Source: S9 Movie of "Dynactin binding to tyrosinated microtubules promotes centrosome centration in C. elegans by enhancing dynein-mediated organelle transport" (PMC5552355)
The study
The authors use genome editing in C. elegans to alter the microtubule-binding region of p150 (DNC-1), a subunit of dynactin, the activator of the microtubule motor dynein. They test what this region does for dynein in the early embryo.

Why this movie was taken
To follow small organelles in control and mutant one-cell embryos during the centration phase, between pronuclear meeting and nuclear envelope breakdown. Left: p150 wild type. Right: p150 G45R + Δexon 4-5, a point mutation in the CAP-Gly domain plus loss of the adjacent basic patch. The only marker is mCherry::RAB-5, which labels early endosomes; the display appears to be inverted greyscale, so labelled endosomes are dark. Anterior is left in both panels. Live spinning-disk imaging, a single confocal section; the paper says the focal plane included the nucleus-centrosome complex (the two pronuclei and their centrosomes). One image every 0.4 s; no clock printed. Each image seems to be stored twice in the file (about 425 distinct of 850). Scale bar 10 µm.

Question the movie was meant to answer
How do early endosomes move in the one-cell embryo during this phase, and does their movement differ between the two genotypes?

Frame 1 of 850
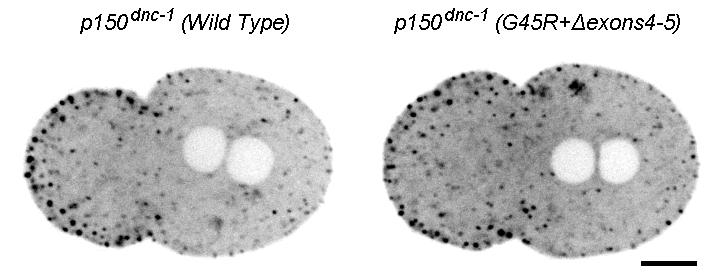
Both one-cell embryos have just brought their pronuclei together and have yet to centre them. The two pronuclei, seen as voids because RAB-5 stays in the cytoplasm and on membranes, touch or nearly touch in the posterior half, and the pseudocleavage furrow, a transient product of anterior actomyosin contractility, still indents each cell.

RAB-5 marks early endosomes, which receive cargo internalised at the plasma membrane. In both genotypes the largest and brightest ones crowd beneath the anterior cortex, while smaller, fainter ones scatter through the cytoplasm; anterior enrichment of early endosomes depends on actomyosin and PAR polarity [PMC1876258]. From other work, centrosomes beside the pronuclei nucleate microtubules with their plus ends outward, so dynein, activated by dynactin, should carry endosomes inward toward the minus ends. Drag on such cargo is thought to pull back on the microtubules and help move the nucleus-centrosome complex to the cell centre. Neither microtubules nor centrosomes are labelled here.

The p150 mutation disables the CAP-Gly domain and removes the basic patch, testing whether dynactin's own grip on microtubules helps dynein start or sustain these runs. Small puncta already flank the wild-type pronuclear junction, where centrosomes are expected, and are hardly present in the mutant. The mutant's endosomes still populate cortex and cytoplasm, with an irregular cluster beneath the lateral cortex just behind the furrow. One image cannot show transport, so any difference must come from following the endosomes.

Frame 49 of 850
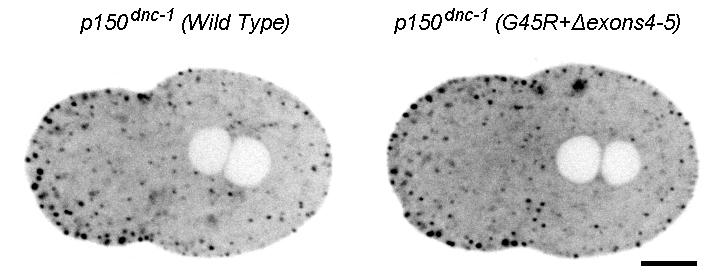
Over about 10 s, both zygotes let the pseudocleavage furrow relax while the pronuclei press together. The anterior half rounds out as the notch becomes shallower, probably because anterior actomyosin tension is falling. In each cell the slit between the pronuclei narrows to a flattened contact, mainly because the anterior, presumably maternal, pronucleus shifts slightly posteriorly. Other work attributes this final approach to dynein pulling along sperm-aster microtubules. The joined pair has not yet moved anteriorly, so centration is not apparent in either genotype.

The wild type already holds a small cloud of RAB-5 puncta on each side of the pronuclear junction, where centrosomes are expected, within the first few seconds; the mutant holds almost none. In other work, early endosomes reaching the centrosome stop and are retained there [PMC1876258]. Most of the largest endosomes remain under the anterior cortex in both embryos, perhaps tethered or not engaged by dynein. A few do run: in the mutant, two endosomes beneath the furrow and one at the anterior cortex each step 1-2 µm inward within about 2 s and then stop, and wild-type endosomes make similar short runs. The mutant can therefore start inward movements, yet no cloud forms. Its irregular cluster persists beside the furrow.

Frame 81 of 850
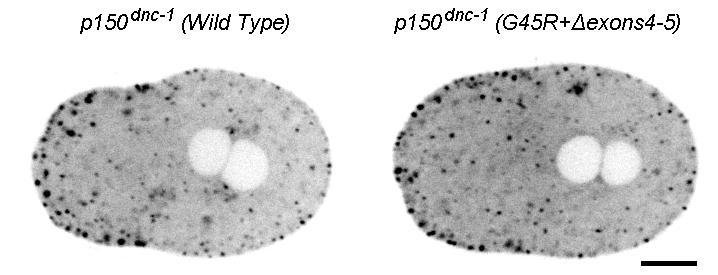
Over about 6 s, both zygotes keep relaxing their pseudocleavage furrow. The mutant's notch is almost gone while the wild type's is still indented, and each anterior pole pulls back by roughly 1 µm as the anterior half widens. This fits a fall in anterior cortical contractility; the furrow difference probably reflects slightly different stages rather than dynein. The wild-type pronuclear pair rocks, tilting about 10° further by mid-interval and swinging partly back, as if the pulls on its two asters were already unequal; the mutant's pair tilts only a few degrees. Neither pair has moved anteriorly, so centration has still not begun.

In the wild type, RAB-5 endosomes become more distinct on both sides of the pronuclear junction, as expected if dynein delivers them to microtubule minus ends at the centrosomes. One in the posterior half stretches into a streak and advances about 4 µm in under 8 s, then pauses. The mutant has only faint puncta at its junction and no comparable run in this interval, although most large anterior endosomes keep their spacing in both genotypes. Small mutant endosomes line up between the posterior cortex and the junction, possibly along microtubules, so some transport may remain. The irregular cluster outlasts the furrow, so the furrow is not what holds it there.

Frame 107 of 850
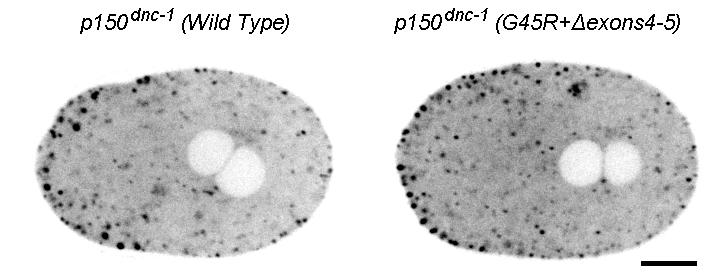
The wild-type zygote now begins to turn its joined pronuclei. Over about 5 s, the posterior pronucleus swings sideways around its partner, steepening the pair's tilt by roughly 10°, mostly in the last 2 s. Unequal dynein pulling on the two asters could produce this torque, and such rotation normally brings the centrosomes onto the long axis. The mutant's pair stays nearly aligned with that axis, and neither pair has moved clearly anteriorly. Both anterior cortices keep relaxing, and only the wild type retains a shallow notch.

In the wild type, RAB-5 endosomes on one side of the junction form a short row close to the pronuclei, while those on the other side fade, probably as they or the centrosome leave the focal plane. The mutant gains a distinct punctum at its junction, so some inward delivery may persist. One wild-type endosome near the anterior cortex runs about 2.4 µm inward within 2 s, blurring into a streak before stopping, fast enough for dynein. Most other large anterior endosomes keep their spacing in both genotypes, so being still is the usual state; what sets the wild type apart here is the occasional run, of which the mutant shows none.

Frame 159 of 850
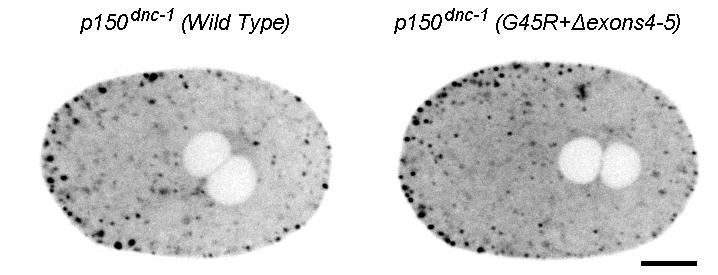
The wild-type zygote is now both rotating and beginning to centre its pronuclei. Over about 10 s the joined pair tilts by a further 10-15° and its midpoint moves roughly 1 µm anteriorly, with some sideways drift. The mutant's pair tilts only slightly, by under 10°, and makes no clear anterior progress. Weaker dynein pulling could explain this lag, but a small difference in stage could too. The wild-type pseudocleavage furrow has nearly gone.

Wild-type endosomes continue to move fast at times: mid-interval, some beneath the former furrow briefly appear as short streaks slanting toward the pronuclei, as expected if they move along microtubules during an exposure. Others form a loose row leading to the junction, where RAB-5 signal briefly intensifies. Most large cortical endosomes stay put.

The mutant shows no comparable streaks, though a short row of small puncta points inward from its anterior cortex late in the interval. Its junctional punctum has disappeared, weakening the earlier case for inward delivery there. Its irregular cluster changes shape but stays near the cortex.

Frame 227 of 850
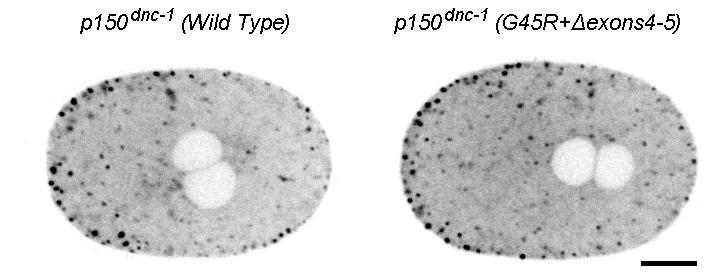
The wild-type zygote now centres and rotates its pronuclei together. Over about 14 s the joined pair advances nearly 3 µm anteriorly and turns a further 20°, bringing the expected centrosome axis closer to the long axis. The mutant's pair advances only about 1 µm without turning, so centration has probably begun there but weakly, although staging could contribute.

Wild-type endosomes now give strong evidence of inward transport. From the clump under the former furrow, large RAB-5 material detaches, moves inward and stretches toward the pronuclei, so even large cortical endosomes can be mobilised. Late on, one endosome leaves the posterior cortex, stretches into a streak and travels about 7 µm toward the pronuclei in roughly 4 s, at about 2 µm/s or more, then stops and rounds up. Dynein is fast enough for this: in other work, early endosomes reach the centrosome from the cortex at about 1.3 µm/s [PMC1876258].

The mutant's irregular cluster loosens into separate puncta that stay near the cortex, suggesting dispersal without much inward pulling. Two small puncta do appear beside the mutant's pronuclear junction mid-interval and remain there, so some endosomes probably still arrive, or enter focus, near its centrosomes.

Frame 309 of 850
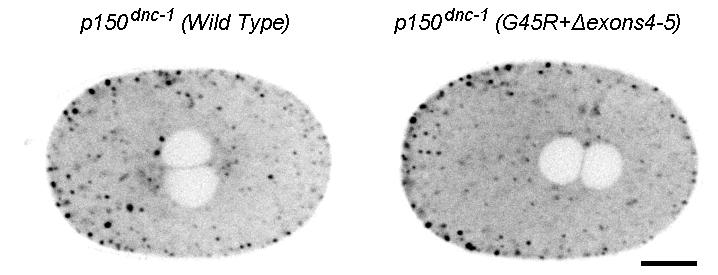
The wild-type zygote has nearly completed centration and rotation. Over about 16 s its pronuclear pair advances about 2.5 µm to mid-cell and turns a further 10-15°, leaving the expected centrosome axis almost along the long axis. The mutant's pair advances about as far, so its centration is late, but it stays roughly 6 µm posterior of centre and has turned by no more than a few degrees.

Wild-type RAB-5 endosomes now show inward delivery directly. One large anterior endosome moves inward about 5-6 µm in steps, and two settle against the pronucleus near the anterior cloud, which travels with the junction and so probably surrounds a centrosome. Dynein runs are thus interrupted by pauses; the posterior endosome that ran fast just before now barely moves.

In the mutant, the loosened cluster stretches and its parts step inward, about 3 µm in all, at roughly 1 µm/s during the steps, and a brighter punctum joins those beside the junction. Some dynein transport therefore probably persists, though large anterior endosomes remain mostly peripheral.

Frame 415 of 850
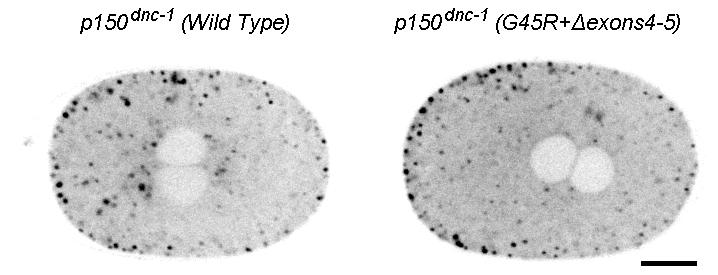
The wild-type zygote finishes centration and rotation over about 21 s: its pronuclear pair moves only about 1 µm further, to just past mid-cell, and turns the last few degrees, mostly in the first 2-3 s. Soluble mCherry::RAB-5 now seeps into the pronuclei of both embryos, probably as their envelopes become permeable ahead of breakdown. By the end the wild-type pronuclei and the mutant's anterior one are roughly a third filled, and the mutant's posterior pronucleus lags only slightly, so the two embryos are closely matched in the cell cycle. The mutant's pair begins to turn, by roughly 8°, but advances under 2 µm and remains about 4 µm posterior of centre. At matched stage, its centration is therefore weak as well as late.

Wild-type endosomes keep feeding the anterior cloud. Streaks pointing toward the pronuclei appear early, a large endosome beneath the anterior cortex then stretches and runs about 3 µm inward in 2 s, and others that had paused for many seconds move off again. Large RAB-5 material joins the cloud in the last few seconds, consistent with dynein runs between pauses. The mutant's cluster stalls, no comparable cloud forms, and its large anterior endosomes stay peripheral, suggesting that inward transport is infrequent.

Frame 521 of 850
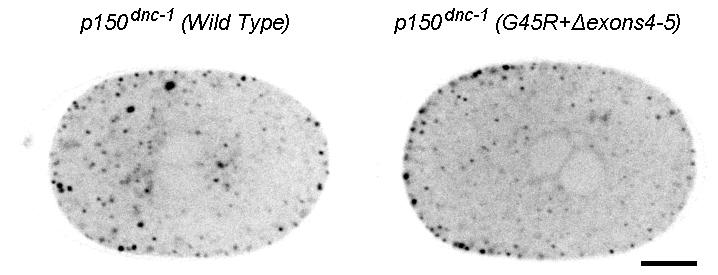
Both zygotes let soluble mCherry::RAB-5 fill their pronuclei, probably as nuclear pores come apart before full envelope breakdown. The wild-type pronuclei are half filled at about 87 and 92 s and have almost vanished into the cytoplasm. The mutant's anterior pronucleus is half filled at about 89 s, in step with the wild type, and its posterior one at about 96 s. A thin line between the wild-type pronuclei and faint outlines around the mutant's suggest that membrane persists. A lag of only a few seconds means staging explains little of the centration defect. Over about 21 s the mutant's pair turns another 10-15° but advances only about 1 µm and remains roughly 3 µm posterior of centre, whereas the wild-type pair holds mid-cell.

Wild-type endosomes still move inward, though fewer make clear runs than before: a streak points from beneath the former furrow toward the adjacent pronucleus, an endosome then rests near that pronucleus, and puncta become more distinct in the posterior cloud. The clump under the furrow compacts into one large body, perhaps by tethering or fusion. In the mutant, the loosened cluster stays put and no comparable clouds form, consistent with infrequent dynein runs.

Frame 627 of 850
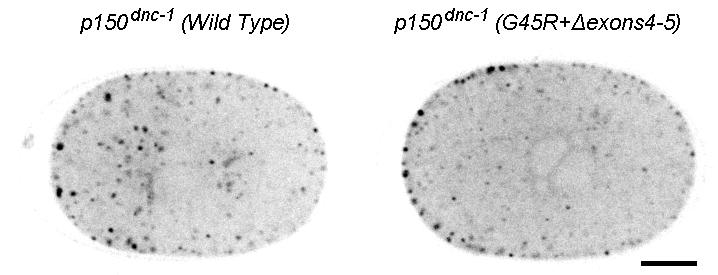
The wild-type zygote has finished centration but still gathers early endosomes around its expected centrosomes. Over about 21 s its nuclear region holds mid-cell. RAB-5 puncta concentrate in front of it, part of the anterior cloud forms a narrow band along its edge, and a streak lies in the posterior cloud. A large endosome joins the anterior cloud mid-interval and stays several seconds, fitting dynein delivery followed by retention near microtubule minus ends. Another briefly streaks near the posterior cortex along a line toward the posterior cloud. The large body under the former furrow shrinks over several seconds while small puncta trail inward from it, leaving a diffuse patch; it may be breaking up and feeding transport, although leaving the focal plane could contribute.

The mutant's pronuclei also take up soluble RAB-5 further, leaving faint membrane outlines. Their pair gains at most 1 µm, stays roughly 2 µm posterior of centre and shows no clear further turning. Its large endosomes remain cortical and its loosened cluster fades in place, partly because the fluorescence bleaches, so delivery without p150's microtubule-binding region still looks infrequent, though not necessarily absent.

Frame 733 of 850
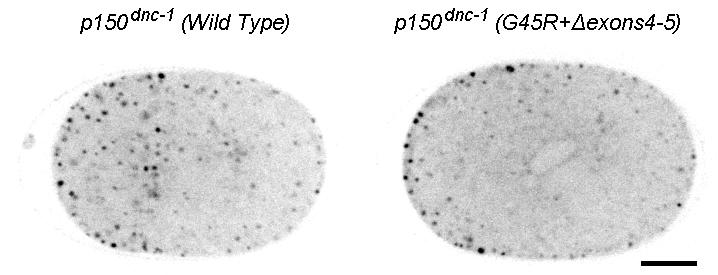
Both zygotes dismantle their nuclear envelopes while wild-type centrosomal regions keep holding early endosomes. Over about 21 s the wild-type nuclear region stays at mid-cell without a clear boundary. RAB-5 puncta and short elongated structures persist along its anterior edge; one bright endosome holds its place for roughly 10 s, fitting retention near microtubule minus ends. From a doublet at the anterior cortex, one large endosome breaks away and moves about 2 µm inward in 2 s. Another large body beneath the anterior cortex stretches, then gives way to smaller puncta, suggesting fragmentation or separation of a cluster. The posterior cloud shifts a further 1-2 µm from the nuclear region, as its centrosome would if the spindle were forming, and becomes diffuse late.

In the mutant, the posterior pronucleus loses its outline, while the anterior one narrows to a slanted, RAB-5-poor pocket, probably bounded by residual membrane. The pronuclear contact turns another 20-25° without clear anterior progress. Large endosomes stay peripheral, but a sparse group of small puncta persists beyond the contact's posterior end, where a centrosome is expected, so some delivery of small endosomes probably continues.

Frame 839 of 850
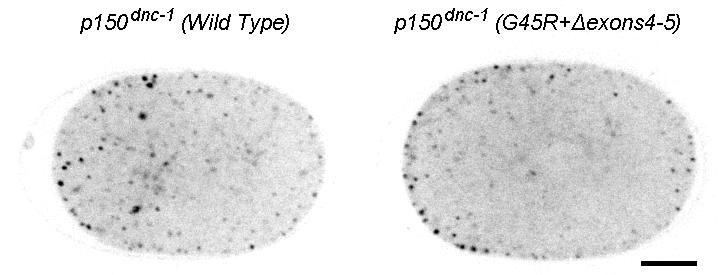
Over about 21 s the wild-type zygote loses the last trace of its nuclear boundary, the mutant nearly does, and early endosomes still gather most strongly around the wild type's expected centrosomes. The wild-type anterior band of RAB-5 puncta rounds into a looser cloud and its brightest members disperse or leave the focal plane, while the posterior cloud drifts about 2 µm further posteriorly, fitting separation of the spindle poles. A large endosome or cluster, appearing late beneath the anterior cortex, moves roughly 2 µm toward the anterior cloud in under 4 s, consistent with dynein transport. Another large body stays put throughout, so engagement remains intermittent.

The mutant's RAB-5-poor pocket elongates and its outline blurs, probably as residual membrane opens, but it stays paler than the surrounding cytoplasm. Its nuclear region remains 2-3 µm posterior of centre. A few puncta gather at the anterior end of this region and sparser ones mark the posterior end, strengthening the case for residual delivery of small endosomes. One brighter endosome sits several micrometres beneath the cortex, but most large ones remain peripheral. Together, this suggests that p150's microtubule-binding region makes inward transport more frequent rather than being absolutely required.

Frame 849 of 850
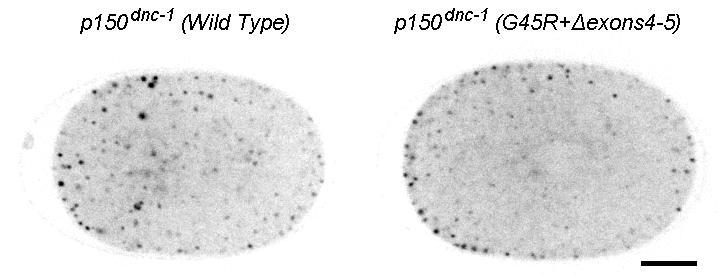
Neither zygote moves its nuclear region detectably in these last 2 s, so the wild type remains centred and the mutant slightly posterior. The large wild-type endosomes beside the anterior cloud hold their positions, and one lumpy body changes outline without travelling, like a cluster of tethered endosomes. Dynein runs are therefore intermittent even with intact p150. The anterior cloud looks a little more diffuse, probably as endosomes leave the focal plane, while the posterior cloud keeps a few distinct puncta.

The mutant's large endosomes stay peripheral. The small puncta at the ends of its nuclear region dim slightly but remain, so the sign of residual delivery holds, and the RAB-5-poor area is still faintly visible.

Over the whole movie, wild-type endosomes make straight inward runs about four times as often as the mutant's, inward runs far outnumber outward ones, and centration goes further. The mutant's few runs are shorter on the whole but not clearly slower. This supports p150's microtubule-binding region making dynein runs more frequent, although one embryo per genotype and so few mutant runs leave their speed and length uncertain.

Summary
Early endosomes bind dynein, which dynactin activates and which walks toward microtubule minus ends at the centrosomes. Drag on such cargo is thought to help pull the nucleus-centrosome complex to the cell centre. Over about 170 s, both zygotes began with joined or nearly joined pronuclei 9-10 µm posterior of centre and relaxed their pseudocleavage furrows. The wild-type pair rocked at about 13 s, turned steadily from about 20 s, was close to mid-cell by 62 s and had finished rotating soon after. Small RAB-5 clouds flanked its pronuclear junction, where centrosomes are expected, from the first seconds; they grew as endosomes ran inward in interrupted steps, and were strongest anteriorly. The mutant pair advanced later, was still about 6 µm posterior at 62 s, turned mainly after that, and stopped 2-3 µm short of centre. Most of its large endosomes stayed cortical. Soluble RAB-5 half filled the pronuclei at 87-92 s in the wild type and 89-96 s in the mutant, so their cell-cycle timing was nearly the same while their centration was not.

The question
Wild-type early endosomes move inward intermittently, at about 1-2 µm/s between pauses, and gather around the expected centrosomes; one crossed about 7 µm in roughly 4 s (frames 211-231). Following endosomes through every image, with similar numbers visible in both embryos, straight inward bursts of at least 1.2 µm in 2 s occurred 39 times in the wild type (4 outward) and 9 times in the mutant (1 outward). Those over 2 µm were seen only in the wild type. The share of the brightest fifth of endosomes lying more than 4 µm beneath the cortex rose from 3% to 34% in the wild type and stayed at 4% or less in the mutant. The mutant's inward bursts had similar peak speeds, near 1 µm/s, and only sparse small puncta gathered by its nuclear region. So their movement differs: inward runs are much rarer without p150's microtubule-binding region, and probably shorter, but not clearly slower. Less frequent dynein engagement is the likeliest reading. Microtubules and centrosomes are unlabelled, one section loses endosomes that leave focus, the fastest streaks are undercounted, fluorescence bleaches by nearly half, and there is one embryo per genotype.

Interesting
1. The mutant pair moves anteriorly before it turns (frames 227-309), whereas the wild type does both together. Translation and rotation may need different amounts or balances of dynein force. I am moderately sure of the sequence, but not of its cause. Labelled centrosomes in many embryos, with partial dynein depletion, would test it.

2. A RAB-5-poor pocket outlasts the pronuclear outlines in the mutant and is still faintly visible in frame 849, although its pronuclei became permeable almost in step with the wild type's. Nuclear membrane removal may therefore be slower there. In other work, pulling by astral microtubules helps take apart the lamina and the envelopes between the pronuclei [PMC8956289], so weaker pulling could be the cause. Confidence is low, since focus differs. Labelled lamin and nucleoporins, imaged in z-stacks, would test it.

3. Irregular RAB-5 clusters lie beneath or beside the furrow. The mutant's loosens and steps inward about 3 µm without dispersing to the pronuclei, while wild-type material there stretches and moves inward (frame 227). Clusters may be tethered endosomes that dynein pulls apart. I am fairly sure they exist, but unsure of their nature; earlier work could not tell enlarged endosomes from aggregates [PMC1876258]. Electron microscopy, or depletion of the tether EEA-1, would help.

